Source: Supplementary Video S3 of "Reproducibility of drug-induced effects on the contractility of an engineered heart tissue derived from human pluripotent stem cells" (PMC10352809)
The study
The authors cast human stem cell-derived cardiomyocytes in a fibrin-based matrix between deflectable microposts that serve as force sensors, set quality criteria for these engineered heart tissues (EHTs), and measure their contractility with and without drugs.

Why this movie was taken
It is part of the basic description of tissues made from commercial iCell Cardiomyocytes2, filmed at different ages after casting. This one is listed as day 14, kept in EHT medium; no drug or pacing is mentioned. It is a single greyscale brightfield view from the EHT measuring system, with no fluorescent marker. The tissue runs roughly vertically between two microposts. Scale bar 1 mm. No clock is printed and the frame interval is not given; about half of the 999 frames are duplicates.

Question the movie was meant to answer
Does the tissue move at this age, and if so, how is the movement organised in space and time?

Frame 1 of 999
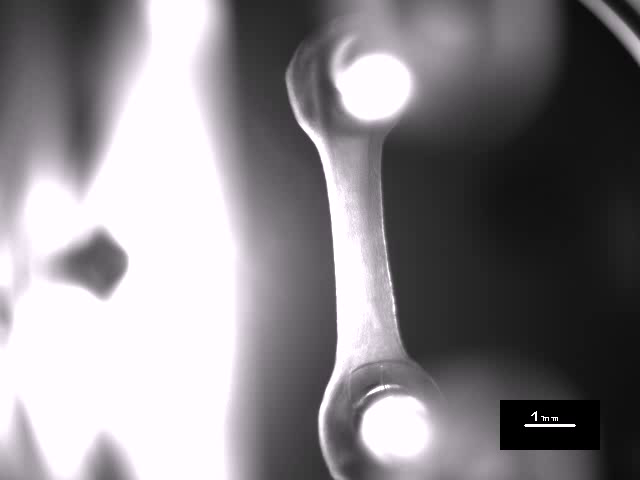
This engineered heart tissue is a strip of human stem cell-derived cardiomyocytes that has reshaped its fibrin matrix into a compact, muscle-like cable anchored around two flexible posts. By day 14 the cells have pulled the gel into a smooth-edged shaft about 1 mm wide and over 4 mm long, flaring into collars that wrap each post. The narrow waist records sustained cell traction against fixed ends. Faint lengthwise texture in the shaft fits cells and fibrin aligned along the line of tension, though single cells and sarcomeres are not resolved here.

In such tissues, cardiomyocytes are known to couple through gap junctions, so a spontaneous action potential can spread along the strip. Calcium entry triggers release from the sarcoplasmic reticulum, myosin pulls on actin, and the shortening strip draws the posts together; as calcium is cleared, the bent posts help restore its length. Post deflection therefore reports force. With no drug or pacing mentioned, the movie asks whether the tissue beats on its own, how regularly, and whether its whole length shortens together.

The tissue is intact and attached at both ends, hence under some resting tension, probably. One still frame cannot show whether it is relaxed or mid-beat, so this is only the starting reference.

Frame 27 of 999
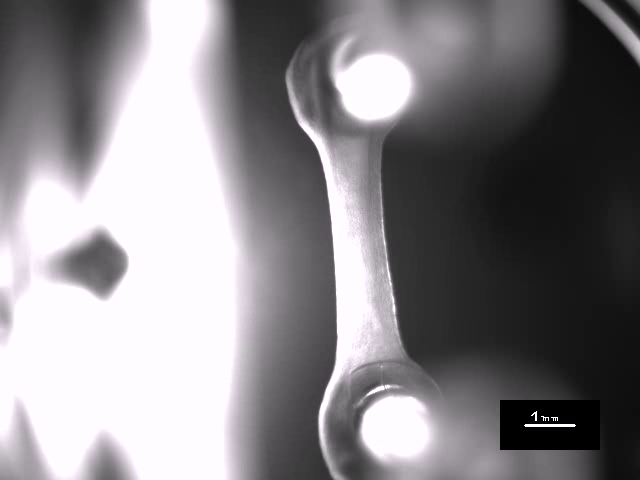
The tissue holds still over this interval: both posts keep their spacing, and the shaft's edges and the collars stay in place, with no shortening that stands out from frame-to-frame noise. A twitch is transient, so an unchanging length suggests that frame 1 caught the strip at rest, probably between beats, with crossbridge cycling low and passive tension in the cells and fibrin balanced against the posts. That makes this length a reasonable provisional baseline for judging later contraction.

The stillness does not show that the cardiomyocytes are silent. About half of the frames are duplicates and the frame interval is unknown, so this stretch may be shorter than one pause between spontaneous beats. A very brief or weak twitch could also fall between the sampled moments, and electrical or calcium activity without movement would be invisible without a reporter.

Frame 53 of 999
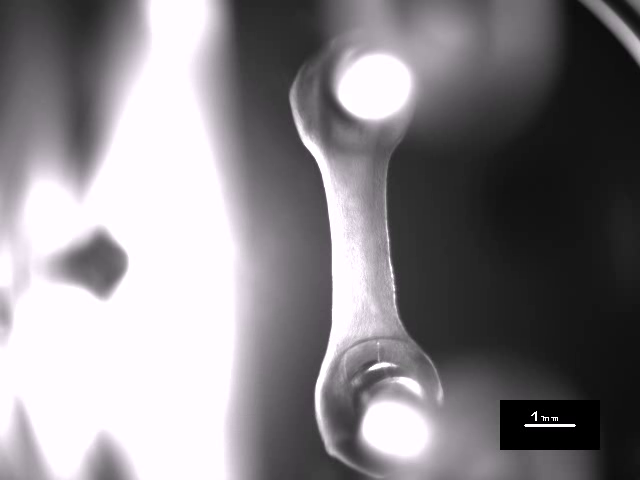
The cardiomyocytes now contract, showing that this day 14 tissue can beat. The strip stays at its resting length until about frame 36, then shortens. By frame 40 it has made only about a third of its stroke, by frame 43 nearly two thirds and by frame 47 about nine tenths; it then levels off to a peak at frame 53, with relaxation not yet seen. At the peak the lower collar has moved inward by about 0.45 mm and the upper by about 0.36 mm, so the shaft is shorter by almost a fifth. It thickens by about a tenth, which is what a cable of constant volume should do.

Underneath, an action potential has probably spread through gap junctions, raising calcium and engaging crossbridges along the strip. Shortening slows as the bending posts resist more and the calcium signal passes its peak. Both collars set off together, but that alone does not prove that all the cells fired at once: the posts are coupled in series through the strip, and in similar tissues they moved in step even when only one end was paced (PMC8828044).

The whole lower collar, with its far rim, is carried inward by nearly the same distance while the bright disc stays in place and a curved face emerges from behind it. The disc therefore probably marks a fixed part of the post, and the collar marks its bending end.

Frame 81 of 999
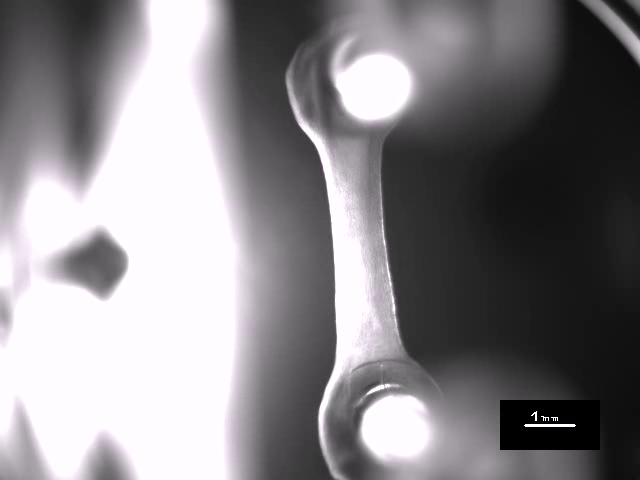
The cardiomyocytes now relax and the strip lengthens, completing most or all of a beat cycle. The tissue holds near peak shortening until about frame 58, starts to lengthen by frame 62, moves fastest between frames 62 and 72, then creeps almost to a stop by frame 81. Both collars move outward with no visible delay between them, by about 0.3 to 0.4 mm, while the shaft narrows by roughly a tenth. That recovery is comparable to the earlier shortening, so the change is reversible rather than lasting compaction.

Underneath, SERCA and the sodium-calcium exchanger are probably lowering cytosolic calcium; thin filaments switch off, crossbridges detach, and the bent posts with stretched elastic elements pull the strip back out. Relaxation is more spread out than the abrupt onset of contraction, and its late tail fits falling post recoil and residual crossbridges, though tissue viscosity could contribute. One cycle cannot yet show a regular rhythm.

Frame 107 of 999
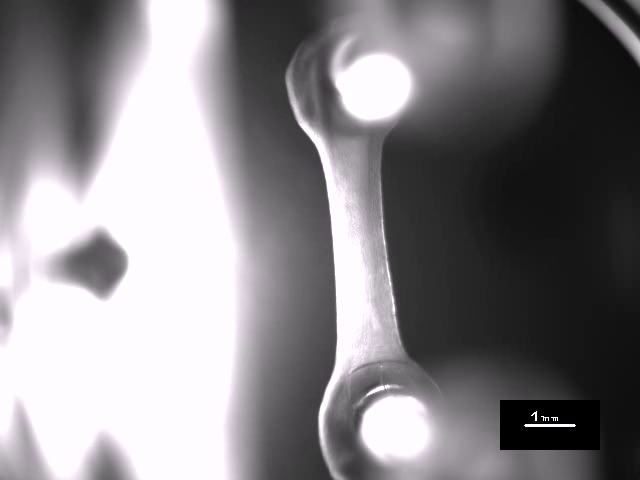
The cardiomyocytes finish relaxing and then rest between beats. At frame 81 both collars still stand slightly inside their resting places, by roughly a fiftieth of a millimetre or about 4 per cent of the stroke; this remnant fades smoothly and is gone by about frame 100, and the strip then stays at its frame 1 length and width through frame 107. A slow tail of this kind fits stretched matrix and tissue viscosity, or a few late crossbridges, with the nearly straight posts supplying little force to speed it. No secondary twitch interrupts it, so there is no visible sign of an aftercontraction, although calcium release too weak to move the posts would be missed.

Underneath, cytosolic calcium is probably low and few crossbridges remain attached, leaving passive tension balanced against the posts. If the beating is spontaneous, some cells are probably depolarising slowly toward threshold. Tissues of this kind made from an earlier iCell product had a smaller IK1 current than those from another stem cell line, yet rested near -74 mV (PMC5918194), so weak IK1 alone need not explain pacemaking. Only the next beat can show whether the rhythm is regular.

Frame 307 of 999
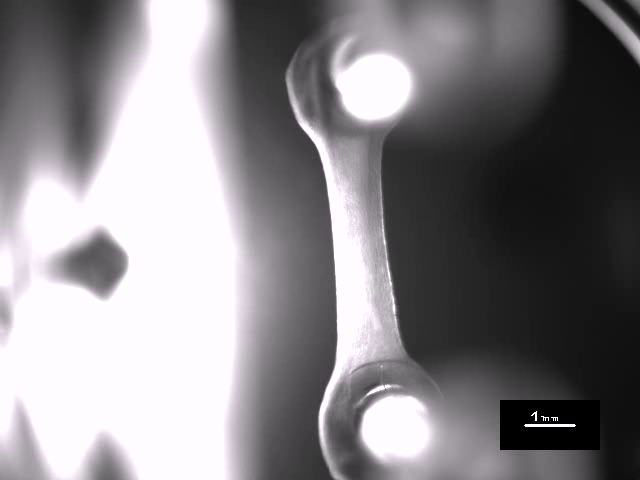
The cardiomyocytes beat twice in this interval, returning the strip to the same resting state each time, so the first twitch was part of repeated activity. Shortening begins near frames 143 and 246 and peaks near 157 and 261; the strip is nine tenths relaxed by about 179 and 283, and a faint tail then fades into rest. Each time the lower collar moves inward by about 0.45 mm and the upper by about 0.35 mm, in phase, as in the first beat.

The three onsets so far are spaced by about 106 and 103 frames, so the rhythm is close to regular with a small drift from beat to beat. Spontaneous pacemaking probably sets it; a stimulator at a constant rate would be expected to give equal intervals, although two intervals are too few to exclude pacing.

At rest, collar spacing and shaft width match frame 107. The near-identical strokes suggest that each action potential releases a similar amount of calcium and that its removal, with post recoil, resets the tissue, with no visible drift in resting tension or matrix compaction.

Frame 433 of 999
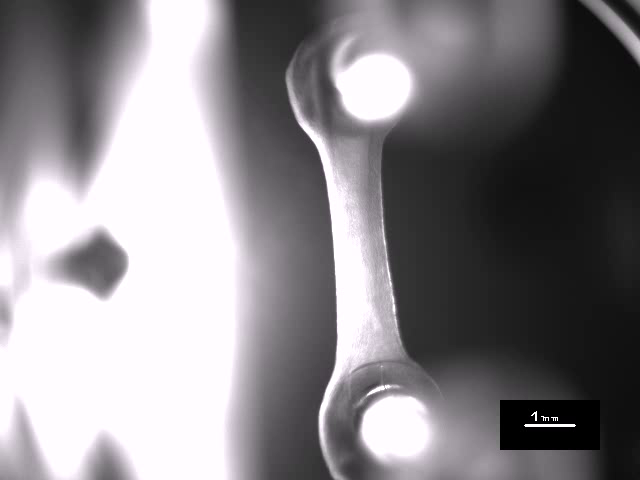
The cardiomyocytes fire one more coordinated twitch, this time a little early, and return the strip to the same resting state. Shortening starts near frame 343 and peaks near 359; the strip is half relaxed by 372, nine tenths relaxed by about 380, and at rest from roughly 400 through 433. The lower collar again moves inward by about 0.45 mm and the upper by about 0.36 mm, in phase.

This onset follows the previous one by only about 97 frames, against 106 and 103 before. The rhythm is therefore near regular but not fixed, which fits a biological pacemaker better than a constant-rate stimulator. The early beat is as large and as broad as its predecessors, so calcium stores and contractility had probably recovered by then, as expected when the strip had already been at rest for half a cycle.

Resting collar spacing and shaft width match frame 307, so the tissue shows no visible creep, lasting shortening or slippage. Calcium removal is therefore probably complete enough between beats to prevent residual tension from building up.

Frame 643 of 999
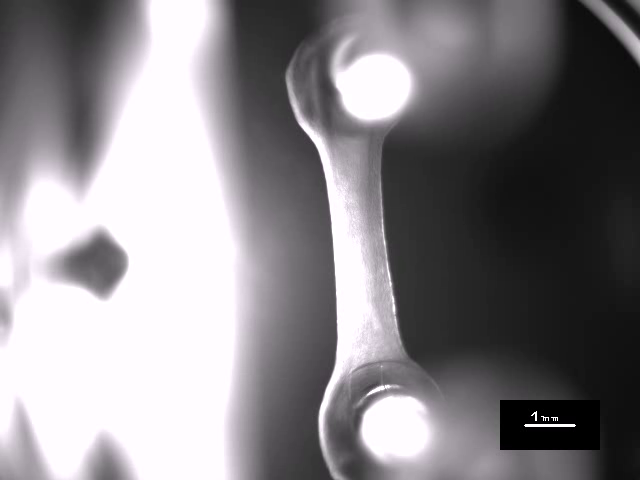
The cardiomyocytes beat twice more, and each time the strip resets fully. Shortening begins near frames 451 and 556 and peaks near 467 and 573; the strip is nine tenths relaxed by about 487 and 593, then rests, with no further twitch before frame 643. In both beats the lower collar moves inward by about 0.45 mm and the upper by about 0.36 mm, in phase, while the shaft thickens by about a tenth.

The first of these onsets follows the early beat by about 107 frames and the second comes 105 frames later. The pacemaker therefore returned to its usual pace after one short cycle, with neither a long compensating pause nor a lasting acceleration. A single dominant pacemaker region that was reset by the early beat, or that simply fired early, could produce this.

Resting collar spacing and shaft width match frame 433. Calcium release, its removal and ATP supply are thus probably in balance from beat to beat, with no visible fatigue or growing residual tension.

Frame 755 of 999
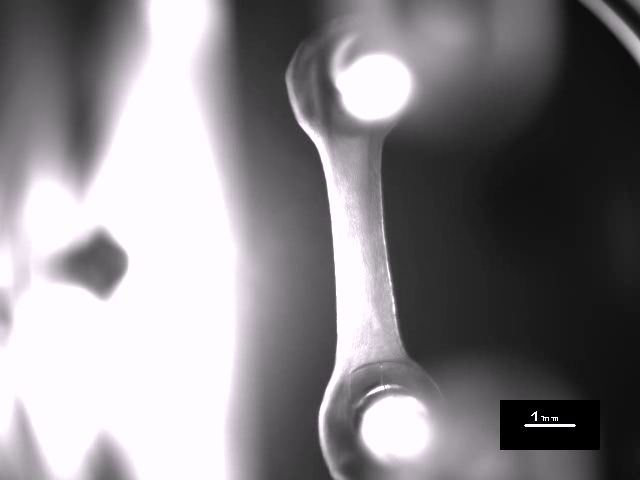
The cardiomyocytes complete one more coordinated beat and return the strip to the same resting state, so this interval shows stable beating rather than a change in the tissue. The strip starts to shorten near frame 663, peaks near 679 with the shaft about a tenth thicker, is nine tenths relaxed by 700 and has settled at rest by about 715, where it stays through 755. Both collars are drawn inward together, the lower by 0.45 mm, as in earlier beats. Its far rim moves inward with the rest while the bright disc stays put, so the collar is probably carrying the bending post with it rather than stretching around it.

This is the seventh beat, about 107 frames after the sixth. Intervals have stayed between 103 and 108 frames apart from the single short cycle, which supports one dominant rhythm, probably from a pacemaker region with slight natural variability. The unchanged resting length suggests that calcium is probably cleared fully during each pause, with no visible loss of contractile response or anchorage.

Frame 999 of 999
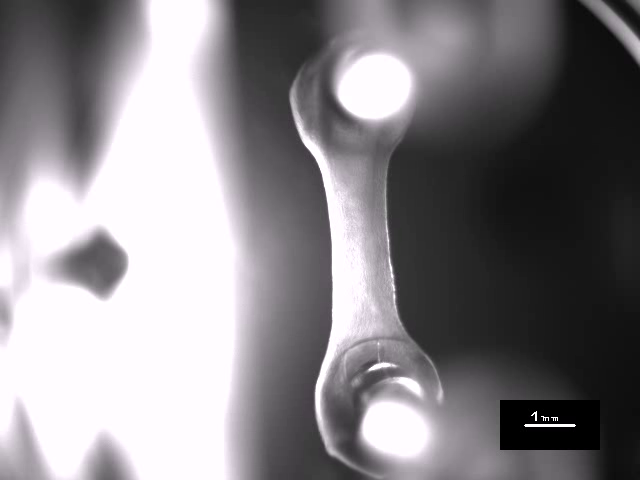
The cardiomyocytes beat twice more and then begin a third contraction, so the movie ends with the strip under active tension. Shortening starts near frames 770 and 876, peaks near 785 and 893, and is nine tenths reversed by about 806 and 912. After a long rest the strip shortens again from about frame 981, is halfway at 986 and reaches its peak by about 997, with the lower collar 0.45 mm and the upper 0.36 mm inward and the shaft roughly a tenth thicker.

These three onsets are spaced by about 106 frames each, steadier than the rhythm earlier in the movie, and this last beat is the tenth. One dominant source, probably an intrinsic pacemaker, therefore still drives the tissue. Gap-junction spread would explain the coordinated shortening, while calcium removal before each next beat would explain the stable resting length.

The tenth stroke is as large as the first, so there is no visible fatigue or lasting contraction. Conduction direction and relaxation from this last beat remain unseen.

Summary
This engineered heart tissue works as a small auxotonic muscle: coupled cardiomyocytes shorten a fibrin-anchored strip against bending posts, then relax as the posts pull it back. It completes nine beats and reaches the peak of a tenth, with onsets near frames 37, 143, 246, 343, 451, 556, 663, 770, 876 and 981. In each beat the collars approach over about 16 frames, by about 0.8 mm in all, and recoil by nine tenths over about 20; a small tail of a few per cent takes some 20 to 25 frames more to fade (frames 75 to 100 in the first beat). Apart from that tail the strip rests for nearly two thirds of the cycle. At peak (frames 53 and 997) the shaft is about a tenth thicker and nearly a fifth shorter; at frames 307 and 643 it matches frame 1. Peak stroke varies by about 1 per cent at the lower collar. Calcium release and removal, crossbridge cycling and gap-junction spread probably underlie this, but none was imaged. I saw no fatigue, creep or slippage.

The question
The movie clearly shows that the tissue moves at day 14. In space, both collars move inward together, within one frame, and the shaft thickens (frame 1 against 53). This is one organised twitch, but the posts are coupled in series, and in similar tissues they moved in step even under pacing from one end (PMC8828044), so their timing cannot show where the wave starts or how fast it travels. In time, twitches recur every 103 to 108 frames, with one interval of 97, separated by quiet rest. Beats per minute cannot be given without a frame interval. Spontaneous beating is likely, and the uneven intervals speak against constant-rate pacing. The paper's supplement describes this video as synchronous beating on day 14; its day 1 movie shows a strip about 2.4 mm wide whose ends barely move, and its day 90 movie shows strong twitches every 143 or so frames. The contrast fits compaction and maturing coupling, but these may be different tissues and frame rates.

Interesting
First, the third-to-fourth interval is about 97 frames against 103 to 108 elsewhere, with no loss of amplitude or change in twitch width. This could be natural pacemaker variability, with contractility already recovered by then. Confidence is moderate: the background flicker keeps its rhythm across the gap, which argues against lost frames, but there is no clock. Test with timestamped force and voltage recording, then paced premature beats.

Second, the lower collar travels about 0.45 mm and the upper about 0.36 mm. Because the two ends should carry nearly equal force, the posts probably differ in effective stiffness or attachment height, or are seen at different angles. I am fairly sure of the difference, less of the cause. Test by calibrating each post and viewing the tissue from the side.

Third, the sharp arc between shaft and lower collar fits a circle about 2.1 mm across, and the arc, the inner bright crescent and the collar's rim all move together by nearly the same distance (frames 1 and 53). The collar therefore hardly shortens, and most of the shortening lies in the shaft. The arc may be the edge of a silicone disc at the post's end, as used in similar tissues to improve anchorage (PMC3505530), rather than a boundary within the tissue; a collar poorer in cardiomyocytes remains possible. Test by imaging a bare post, then troponin staining and strain mapping of shaft and collar.

